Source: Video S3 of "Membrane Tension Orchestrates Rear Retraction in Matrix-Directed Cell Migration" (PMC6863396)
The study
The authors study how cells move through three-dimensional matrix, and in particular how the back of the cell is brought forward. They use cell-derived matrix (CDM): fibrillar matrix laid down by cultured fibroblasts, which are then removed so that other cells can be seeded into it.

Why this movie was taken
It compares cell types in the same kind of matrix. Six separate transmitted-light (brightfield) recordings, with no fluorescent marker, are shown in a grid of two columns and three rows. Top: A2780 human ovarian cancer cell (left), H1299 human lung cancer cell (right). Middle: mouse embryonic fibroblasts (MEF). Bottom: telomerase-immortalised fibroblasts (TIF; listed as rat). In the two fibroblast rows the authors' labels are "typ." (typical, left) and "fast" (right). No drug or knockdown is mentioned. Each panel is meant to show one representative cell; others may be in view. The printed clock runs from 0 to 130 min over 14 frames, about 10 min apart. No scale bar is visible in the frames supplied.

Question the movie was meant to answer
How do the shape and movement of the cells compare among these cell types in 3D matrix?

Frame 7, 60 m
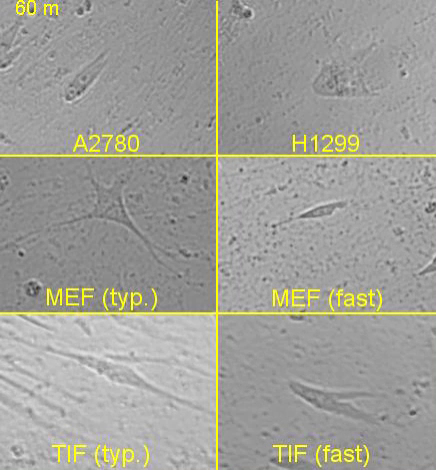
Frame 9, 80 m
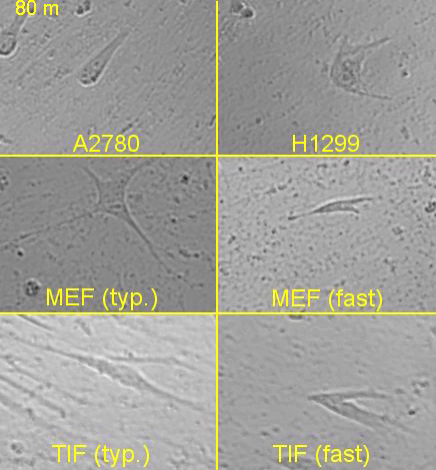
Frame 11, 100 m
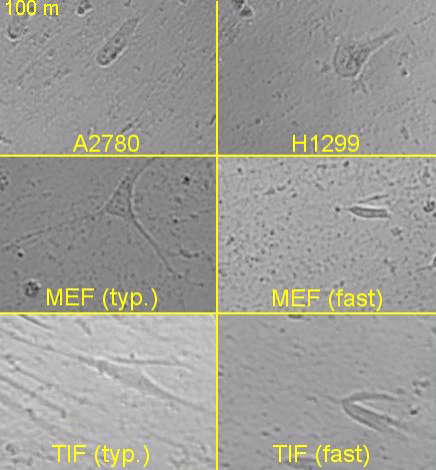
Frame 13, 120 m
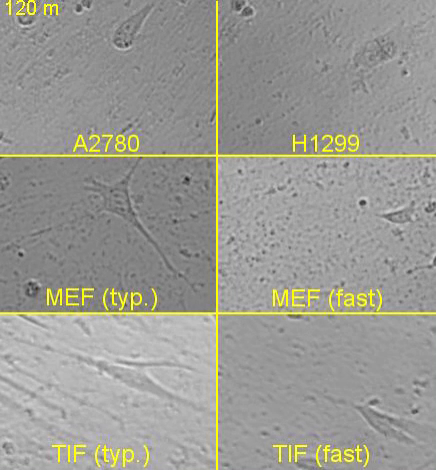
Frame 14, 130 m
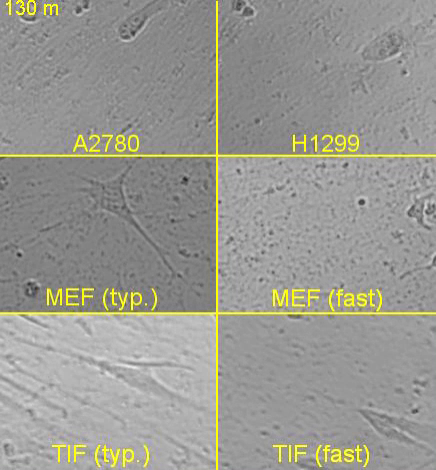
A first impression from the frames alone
A migrating fibroblast apparently sheds a front arm that rounds up into a bead. Seen: the front forks, one prong thins and is separated from the body by a gap, and the body advances past it. By 120 min a compact dark bead lies near the rear end of where the strand was, and it has not moved by 130 min. Inference: the losing arm was cut off with enough membrane and cortex to round up within about 10 min, rather than being retracted. If so, shedding is an alternative to retraction for resolving a fork, and the cell loses material. Established: competing arms that fail to retract can fragment dendritic cells. The main alternative is a particle or unrelated cell that drifted or settled there between frames.

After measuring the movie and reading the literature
A moving fibroblast seems to leave an arm behind
In one mouse fibroblast that had forked into two front arms, the cell moved on along one arm while the other stayed behind as a separate-looking strand and was then replaced, within 10 minutes, by a small round body on the same line; in two other cells of the same movie a losing arm was drawn back in.

This rests on one event in one cell. The tests that would decide it (membrane, cytosol and nuclear labels, frames every 15-30 s, z-stacks) cannot be run on these files. The tether test that could be run proved weak: it found only 2 of 4 tail threads that the eye can see, so 'no link' is not proof of separation.

What is seen is clear. Cells following fibres often send out two arms and must give one up. The fast MEF is forked by frames 8-10. At frames 11 and 12 the body has moved along the lower prong and the upper one lies as an isolated-looking strand with its front tip fixed; the line test finds it at p<0.001 in both frames and not at frames 13 and 14. In its place is a round body 0.2 px off the frame 12 axis (1.6 px off that of frame 11), stationary at frame 14 once drift is allowed for. A random point falls that close in 0.09-0.7% of draws. The observation is confirmed.

The interpretation is partly supported. That the bead is the collapsed, abandoned arm is the best reading (about 70%); full scission is less sure (about 55%). Against it stand possible links at frame 11 rear and frame 12 front (p=0.05 and 0.04), strand darkness that is not conserved, and the coarse frames. Of 3 forks followed to an end, the other 2 ended in withdrawal. The fast TIF is instructive: its losing arm also becomes a compact lump within 10 min, but with a detectable link to the rear (p=0.004), and is mostly gone 10 min later. Collapse may be shared and the outcome may depend on attachment; with one cell each, that is only a hypothesis. Why this arm was not withdrawn is untested. A trailing tail knob may have joined the piece, but the frame 11 geometry speaks against it.

The source paper prints the bead, unmarked, in Figure S2N, with the TIF lump above it. Main Figure 2, to which the video is linked, shows no fibroblast; the text passages and legends found do not mention shedding. The nearest known result is rupture of dendritic cells that lack microtubules or Lfc; related breakage occurs at the rear of cells carrying Bartonella effectors, and migrasomes are smaller and slower. What is left as new is a single case in a fibroblast with no reported treatment. The authors' 16 h recordings could give a count.

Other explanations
1) Delayed withdrawal along a tether too thin to see (about 17%). For: the link test misses half of visible threads; the TIF lump was mostly gone one frame later. Against: the bead does not move or shrink between frames 13 and 14; the TIF lump had a detectable link to the rear (p=0.004), the bead none to the body.
2) Particle or unrelated cell that settled (about 8%). For: single plane, coarse frames. Against: random position that close to the axis 0.09-0.7%, in the interval in which the strand vanishes.
3) Strand withdrawn into the body and bead unrelated (about 5%). For: fate between frames 12 and 13 unseen, possible front link at frame 12 (p=0.04). Against: tip fixed for 10 min.
4) Bead is the old tail knob alone (included in the remainder). Against: 25 px behind the bead site, summed darkness 1,255 against 2,376.
5) Migrasome or retractosome: reviewed as 0.5-3 micrometres over hours, and 50-250 nm over minutes. The bead is about twice the strand's width and formed within 10 min. No scale, so not excluded by size alone.
6) Splice or drift artefact: excluded; background continuous, drift about 1 px.

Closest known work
NEAREST, PMC7265309 (opened at passages): dendritic cells with competing protrusions rupture when microtubules are removed or Lfc is lost (more than 25% of Lfc-/- cells); rupture was seen only in Lfc-/- cells in its Video 9. Same: a fork with an unretracted arm ends in loss of coherence. Left as new: one fibroblast with no reported treatment, in cell-derived matrix, with a piece that rounds up and stays instead of crawling.
PMC4063953 (opened) and PMC7842913 (opened): cells carrying Bartonella effectors fail rear detachment and fragment. Same: a thin connection to a piece gives way as the body moves on. Differs: rear, effector driven.
PMC11473597 (opened): migrasomes and retractosomes left on retraction fibres. Differs: size, and hours for migrasomes.
PMC12757058 (opened): branched cells choose among arms by competition; no shed arm in the passages found.
PMC6211653 (abstract only): megakaryocyte protrusions; different setting.

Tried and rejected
Link test as proof of separation: rejected after its positive control found only 2 of 4 visible threads. Darkness as a mass balance: rejected, since the strand's own value changes by half between frames 11 and 12. Tail knob as certain part of the piece: lowered. First segmentation flooded by background specks (output cut off), replaced by boxed measurements. Typical MEF left arm as a second shedding: too faint. Branched material behind H1299: matrix or trail, not counted. Other movies: wrong cell type or too short. Scale from published speeds: not used, the cell was chosen for being fast. Literature searches found no shed front arm in fibroblasts, but they cover only titles and abstracts of open papers.

